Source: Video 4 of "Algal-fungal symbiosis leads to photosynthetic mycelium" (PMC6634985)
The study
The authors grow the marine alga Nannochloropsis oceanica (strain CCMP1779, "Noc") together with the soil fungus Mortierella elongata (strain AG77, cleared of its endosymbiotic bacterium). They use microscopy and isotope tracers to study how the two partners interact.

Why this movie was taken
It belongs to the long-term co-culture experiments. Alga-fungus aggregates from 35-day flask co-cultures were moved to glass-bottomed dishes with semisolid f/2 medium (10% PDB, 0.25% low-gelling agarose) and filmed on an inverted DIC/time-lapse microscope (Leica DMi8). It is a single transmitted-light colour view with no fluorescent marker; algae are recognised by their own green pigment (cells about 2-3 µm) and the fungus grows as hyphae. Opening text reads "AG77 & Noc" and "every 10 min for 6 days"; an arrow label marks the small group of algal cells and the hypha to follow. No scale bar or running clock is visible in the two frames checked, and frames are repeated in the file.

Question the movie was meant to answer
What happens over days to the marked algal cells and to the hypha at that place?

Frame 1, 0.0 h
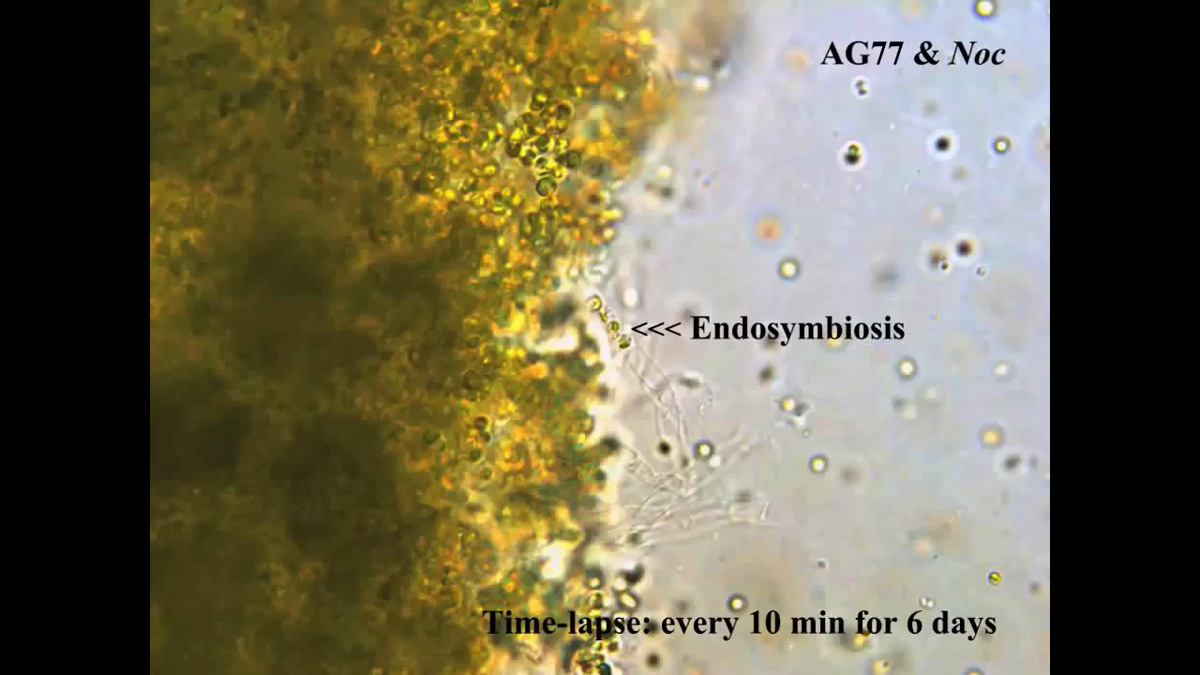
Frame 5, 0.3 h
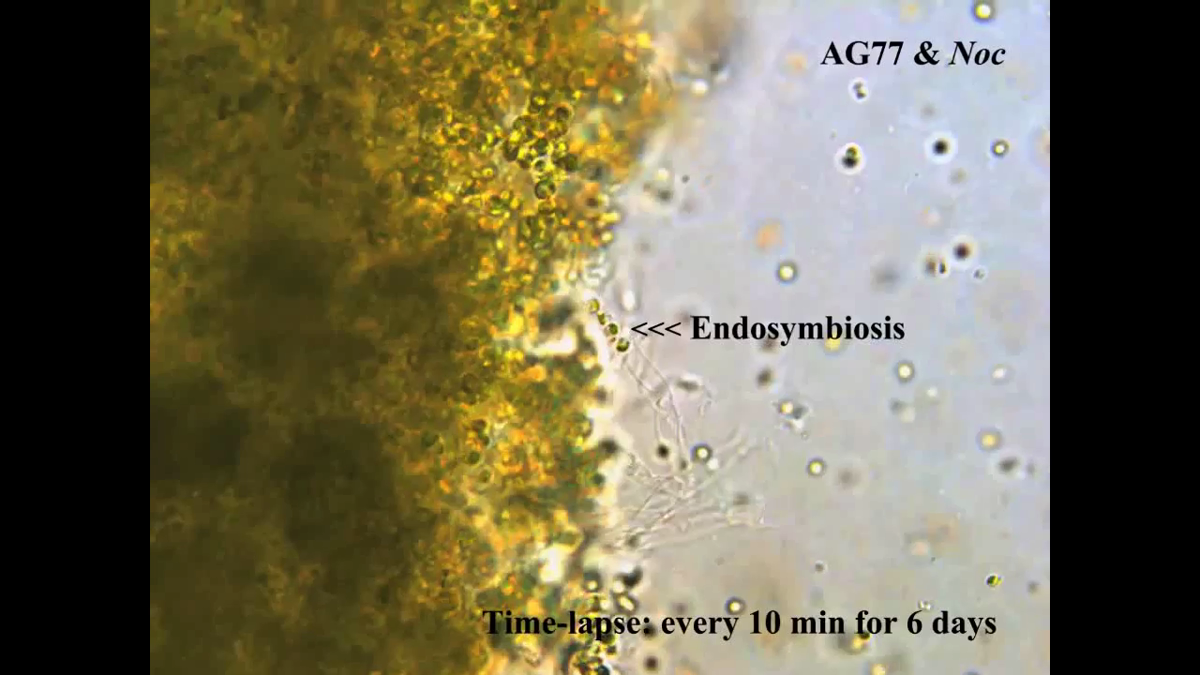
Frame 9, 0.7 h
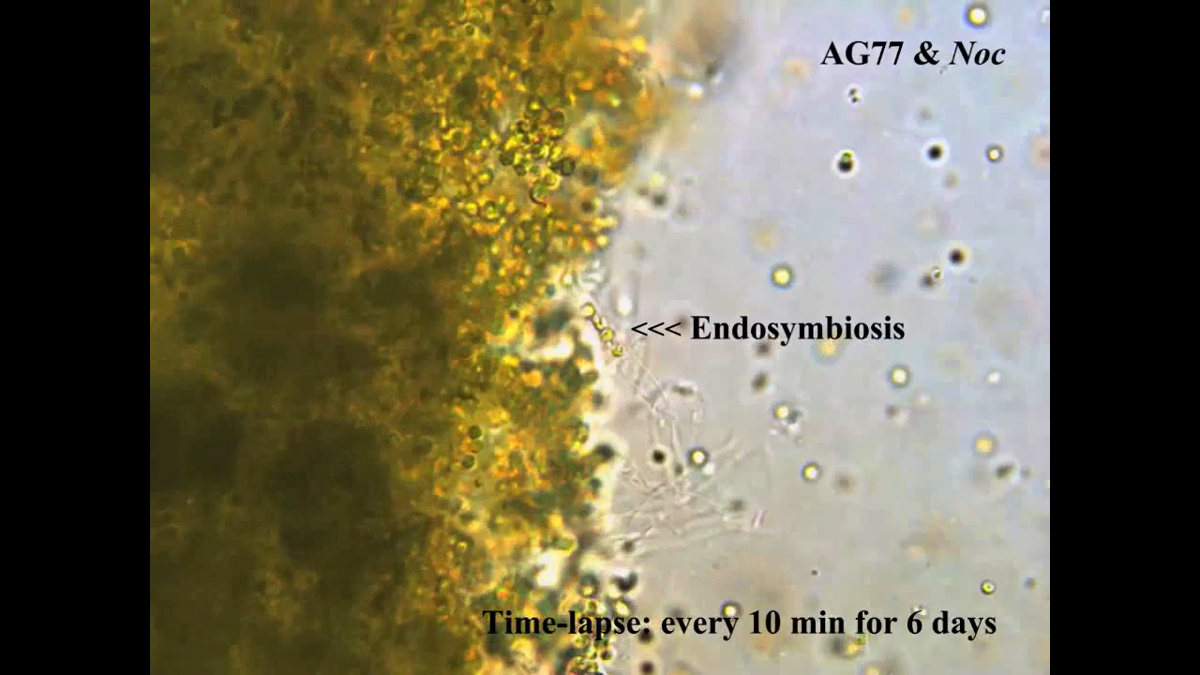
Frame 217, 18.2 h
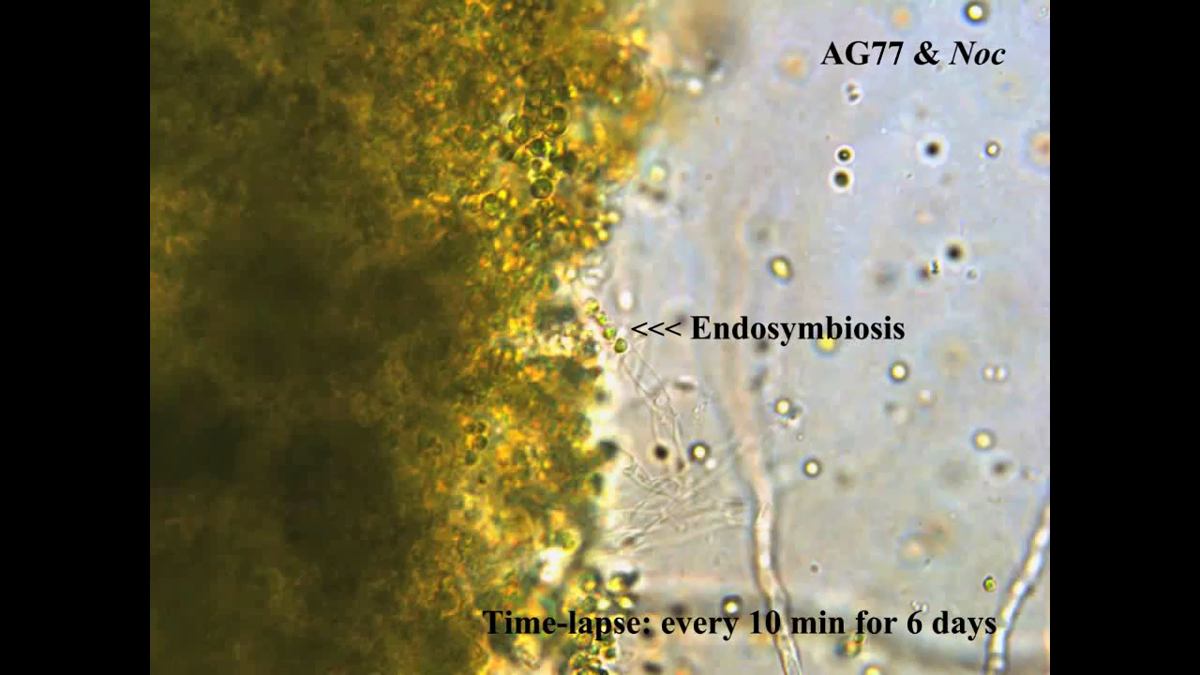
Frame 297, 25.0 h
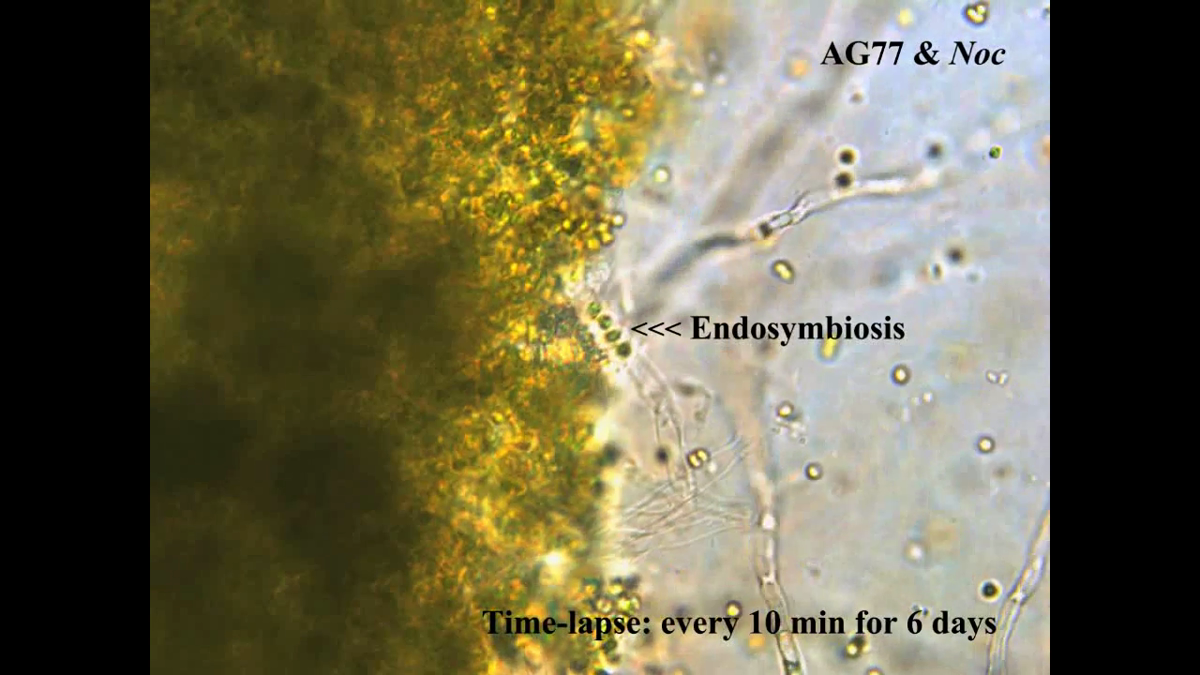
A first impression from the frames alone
The kink and lens-shaped compartment form where a small pigmented body already lay before the hypha arrived. Seen: from 0 h, and again near 12 h, a small blurred pigmented body sits in the gel just above a free alga. At about 20.6 h the new hypha passes through that position and a pigmented spot lies in or over its outline. By 25 h a dark body is there. From about 37 h to the end, the dark-edged lens and kink stay at this place, allowing for slow drift. The notes treated the kink as a vacuole or a pinched segment and did not link it to the earlier body. Inference: the tip may have met an alga and deformed around it, walled off a compartment beside it, or taken it in. If so, the movie would hold a time-resolved contact or entry away from the arrow. A chance overlap of an alga at another depth is a serious alternative.

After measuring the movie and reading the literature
A kinked hypha passes, not swallows, an alga
In the one case filmed, a growing fungal thread bends where it passes a blurred algal cell, but an orange spot stays at the cell's old place and ends up beside the thread five days later, so the cell was most likely not taken in.

First, the limits. This is one hypha and one blurred body in one movie. Depth, physical contact and the identity of the body cannot be tested in a single-plane brightfield view, and no comparable event occurs in the three other movies opened.

The first reader saw a real coincidence. A blurred orange body, probably an out-of-focus alga, lies in the gel from the start. The tip of a broad new hypha reaches it at frame 235 and is past it at frame 238, about 20 h. A sharp zigzag appears with the passage, and a lens-like narrow stretch stays nearby to the end.

The next step, that the alga was engulfed or enclosed, is not supported. An orange spot remains in 18 of 18 time blocks after passage, stronger in red-minus-blue than all eight comparison positions each time, although the margin is small late on. Its offset from the neighbouring alga changes little: (-17.0,-34.7) px before, (-17.4,-32.8) just after, (-12.4,-35.7) at the end. Late in the movie it lies 10-13 px from the hypha axis, outside an outline about 6-7 px in half-width. So the body stays separately visible and ends off the kink, two of the reader's own refuting conditions.

Some measurements point the other way. In frames 301-540 the spot is only about 4 px from the fitted axis, so it overlaps the hypha in projection, though that fit is noisy. Its amplitude dips to 59-68 in frames 301-630, against 70-91 before; the image itself changes brightness and colour at frame 301. At passage the body moved a few pixels more than most landmarks, so a push is possible.

The lens look has an optical contribution. The hypha is dark along its centre before the kink and bright beyond it, so it crosses the focal plane there. The dark body near 25 h is one of several blobs that change between sampled frames; vacuoles are my inference. A second bend lies where no alga was seen, a single control.

The paper's passages describe Video 4 only through the arrowed algae and say the entry stage was not caught by TEM. All of the Fig 4 series was viewed and none shows this event. Hyphae squeezing through narrow gaps or growing past obstacles are known in other fungi.

Verdict: the coincidence in position is seen; reading it as entry or enclosure is most likely a projection effect. Whether the hypha touched the alga, and what caused the bend, remain untested.

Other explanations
Shares of belief, summing to 100%:
1. Overlap at another depth, with an unrelated bend (about 50%). For: contrast inversion at the kink; many blurred algae in the field; a second bend at x about 795-810 where the pre-passage median shows no alga (one case only). Against: the coincidence in place and time.
2. Tip grazed the alga and was deflected, alga outside (about 38%). For: the zigzag appears with the passage; the spot is at the hypha edge; possible push of a few px. Against: the body was strongly blurred where the hypha is sharp; no obvious stall by eye.
3. Compartment or septum formed beside the alga (about 8%). For: sharp lens outline; overlap in frames 301-540. Against: focus crossing explains part of the lens; no wall marker, so untested.
4. Alga taken in (about 4%). For: overlap in projection at frames 301-540 and the dark body at 25 h. Against: the spot is later outside the outline, it persists, and the dark blobs change place. Entry followed by exit is not excluded but has no direct support.

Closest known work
Nearest opened: PMC6634985 (source). Same organisms; shows single algae attached to tips and hyphae, and internalised algae. It differs in not following one tip past one free alga. What is left as new is only one ambiguous passage without demonstrated entry.

- PMC6634964 (eLife Insight, opened): algae aggregate on a hypha, then enter; no single passage event.
- PMC8092280 (opened): hyphae of several fungi grow through 1 µm channels, so narrowing at a constriction is known; artificial channels, not algae.
- PMC10964749 (opened): arbuscular mycorrhizal hyphae meet obstacles, track them, branch, or keep growing and push away; different fungus and obstacles.
- PMC4371639 (not opened, search opening only): Candida tips reorient at small obstacles.

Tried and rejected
- Single-frame peak tracking of the body was unstable because focus and colour jitter; replaced by interval medians, with the free alga as visible reference.
- Minimum-row hypha position was too noisy; a line fit to the proximal hypha is trusted mainly from frame 721 on.
- Patch matching failed for two of eight landmarks, and the free alga matched at only r 0.70.
- The frame-difference check for a stall was dominated by change across the field, so tip steps are by eye.
- Needed but cannot be run: depth separation, chlorophyll, wall stain, and a rate of kinks with and without algae (only one event and one alga-free bend found).
- Lengths are in pixels; no scale is given.

